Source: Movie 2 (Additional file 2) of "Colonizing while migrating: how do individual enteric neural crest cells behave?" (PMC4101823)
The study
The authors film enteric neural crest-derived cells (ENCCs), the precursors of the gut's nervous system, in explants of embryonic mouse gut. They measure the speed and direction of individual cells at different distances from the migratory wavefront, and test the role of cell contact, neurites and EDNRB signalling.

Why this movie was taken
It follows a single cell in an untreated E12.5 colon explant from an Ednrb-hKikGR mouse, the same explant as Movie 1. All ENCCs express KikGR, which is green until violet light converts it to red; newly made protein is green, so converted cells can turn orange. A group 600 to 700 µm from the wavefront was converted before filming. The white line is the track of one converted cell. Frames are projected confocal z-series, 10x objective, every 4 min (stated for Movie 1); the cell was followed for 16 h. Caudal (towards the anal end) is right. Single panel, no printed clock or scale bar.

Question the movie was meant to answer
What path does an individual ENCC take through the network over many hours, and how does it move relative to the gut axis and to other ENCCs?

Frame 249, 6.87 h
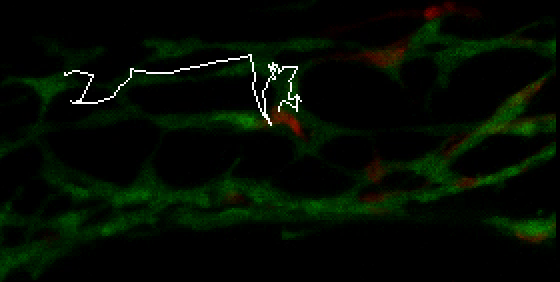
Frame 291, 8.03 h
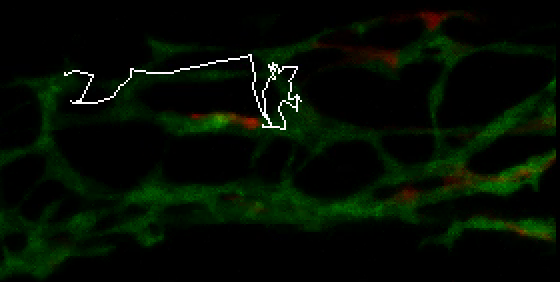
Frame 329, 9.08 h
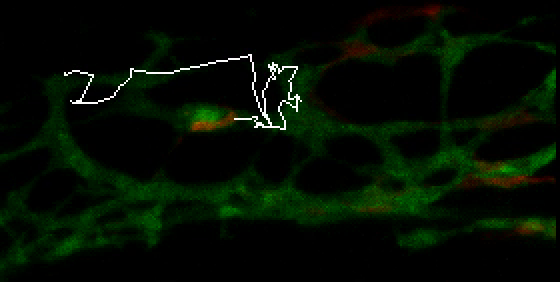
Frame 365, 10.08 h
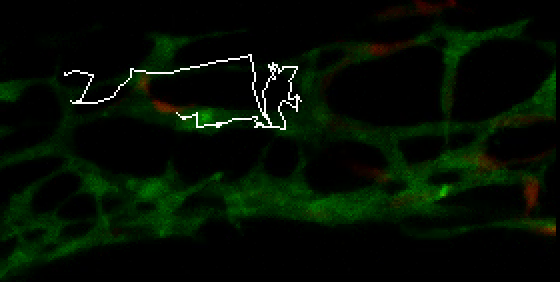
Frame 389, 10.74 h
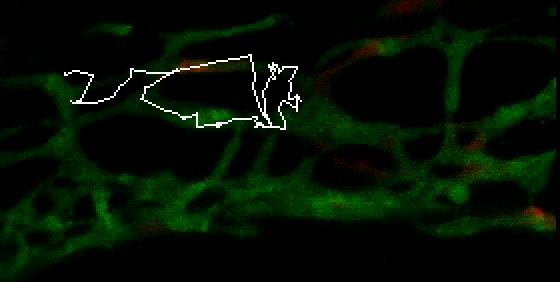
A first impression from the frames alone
An ENCC passes a neighbour by trying one side, withdrawing and going round the other. Frames: a converted process extends past the neighbour's outer side at 8.03 h and is withdrawn by about 8.5 h. A new one grows along the inner side, the body follows by 8.9 h, and the cell emerges rostrally by 10.08 h. Inference: contact here did not force reversal. The cell appears to search for a passable surface, unlike simple contact inhibition of locomotion.

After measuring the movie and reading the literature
Gut nerve precursor probes both sides, then passes
In one filmed encounter, a migrating precursor of the gut's nervous system meets an oncoming cell, sends arms along one edge of it, then the other, then the first again, and squeezes past while the oncoming cell backs up; the paper already notes the passing but not the changes of side.

This rests on one encounter, in one explant, and the tests that would establish a mechanism could not be run: no 3D data, no membrane or neurite label, no second head-on pass.

Enteric neural crest cells colonise the gut along narrow strands, and cells moving in opposite directions often meet. Here a red, converted cell heading rostrally meets a bright green cell heading caudally. The first reader saw it try one side, withdraw, and go round the other.

The core is real. A red process runs along the neighbour's upper edge at frames 287-303, continuous with the tracked body, and is almost gone by frame 307, after which red builds up along the lower edge and the body follows. Movie 1 shows the same sequence in a separate file, so compression did not create it. It is the same event, not a replicate.

Three details change the meaning. A lower-side process had already been extended and lost (frames 261-263; Movie 1 frames 132-135), so the order is lower, upper, lower. The upper and second lower processes coexist for one time point. And as the body passes below, a thin red strand lies on the upper edge until about frame 363; Movie 1 ends too early to check this. Against a clean switch, weak upper red returns at frames 310-313. Repeated probing of both edges fits better than a search that rejects one side; why one arm wins is untested.

The supplied times are stretched. Frame matching indicates that the file covers about 11.5 h, so frames 287-365 took about 1.55 h.

The neighbour had been moving caudally, turned back at contact, retreated about 40 pixels and stalled for about two hours. The network drifted only about 2 pixels along the gut meanwhile, though about 17 across it. Contact coincided with reversal of the partner, not of the tracked cell. Repulsion, pushing and chance cannot be separated; the source says sudden reversals occur.

The source already states that this cell collides with a brighter green caudally moving cell but still proceeds rostrally. Its supplement reports processes exploring many directions and classes 8% of 50 contacts as walk-past. Walk-past is also known for Xenopus neural crest on lines. What I did not find described is the alternation of sides, the straddling and the one-sided reversal. I viewed Figure 2, which shows this cell, but not the supplement's images. I judge it a new case of a known behaviour, of low to moderate interest.

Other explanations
1. Directed search for a passable side (about 0.1): for, a retraction comes before success; against, the side finally used had been tried and left earlier, and the other was reoccupied during the pass.
2. The first process belonged to another converted cell (about 0.03): against, it is continuous with the body at f291-296, only small separate red pieces (18-19 px, beside the tracked cell) lie in that strand at f265-284, and Movie 1 agrees.
3. Projection effect: processes pass above or below in z, or the neighbour's bright core shifts (about 0.12 as main cause): for, projected z-series, yellow overlap, and a core shift in y of up to ~9 px; against, red lies at both outlines of the strand in turn. Order in depth cannot be settled.
4. For the neighbour's reversal only, compatible with any of the above: asymmetric contact inhibition (about 0.35); pushing, dragging by the straddling cell, or chance are equally open, as the source says sudden reversals occur. Not testable with one event.
5. Guidance by a neurite in the strand: cannot be tested, no neurite label.

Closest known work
Nearest opened: PMC4101823 (source), same collision and persistence; differs in not describing alternating processes or the neighbour's response. PMC3773336 (opened, passages only): Xenopus neural crest on 22 µm lines, with contact inhibition, adhesion or walk-past; same outcome class, but in vitro and no side-testing in the passages read. Left as new after both: the order of sides, the straddling and the one-sided reversal, in one encounter. Abstract only: PMC5161303 (model of line collisions that reverse, stick or walk past); PMC4552721 (cadherin switch and contact inhibition); PMC4096386 (commentary on the source); PMC10497540 (protrusions coiling round fibres, a loose parallel).

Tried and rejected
Rejected: another converted cell as source of the process; compression or frame blending as cause (seen in Movie 1); longitudinal drift as cause of the neighbour's reversal (drift across the axis was larger). The supplied clock was rejected, assuming Movie 1's stated 4 min interval. Failed runs: a check (import error), a check (no output; replaced by). A check was used only for the 0.5 scale. The neighbour tracker follows the brightest green spot, so single positions vary by several pixels and those before f176 and around contact are least certain; checked by eye. Searches 24, 25, 26, 32, 33, 37 and 38 returned no title or opening describing side-switching by a passing neural crest cell. Not run: scoring other encounters, 3D, perturbation.

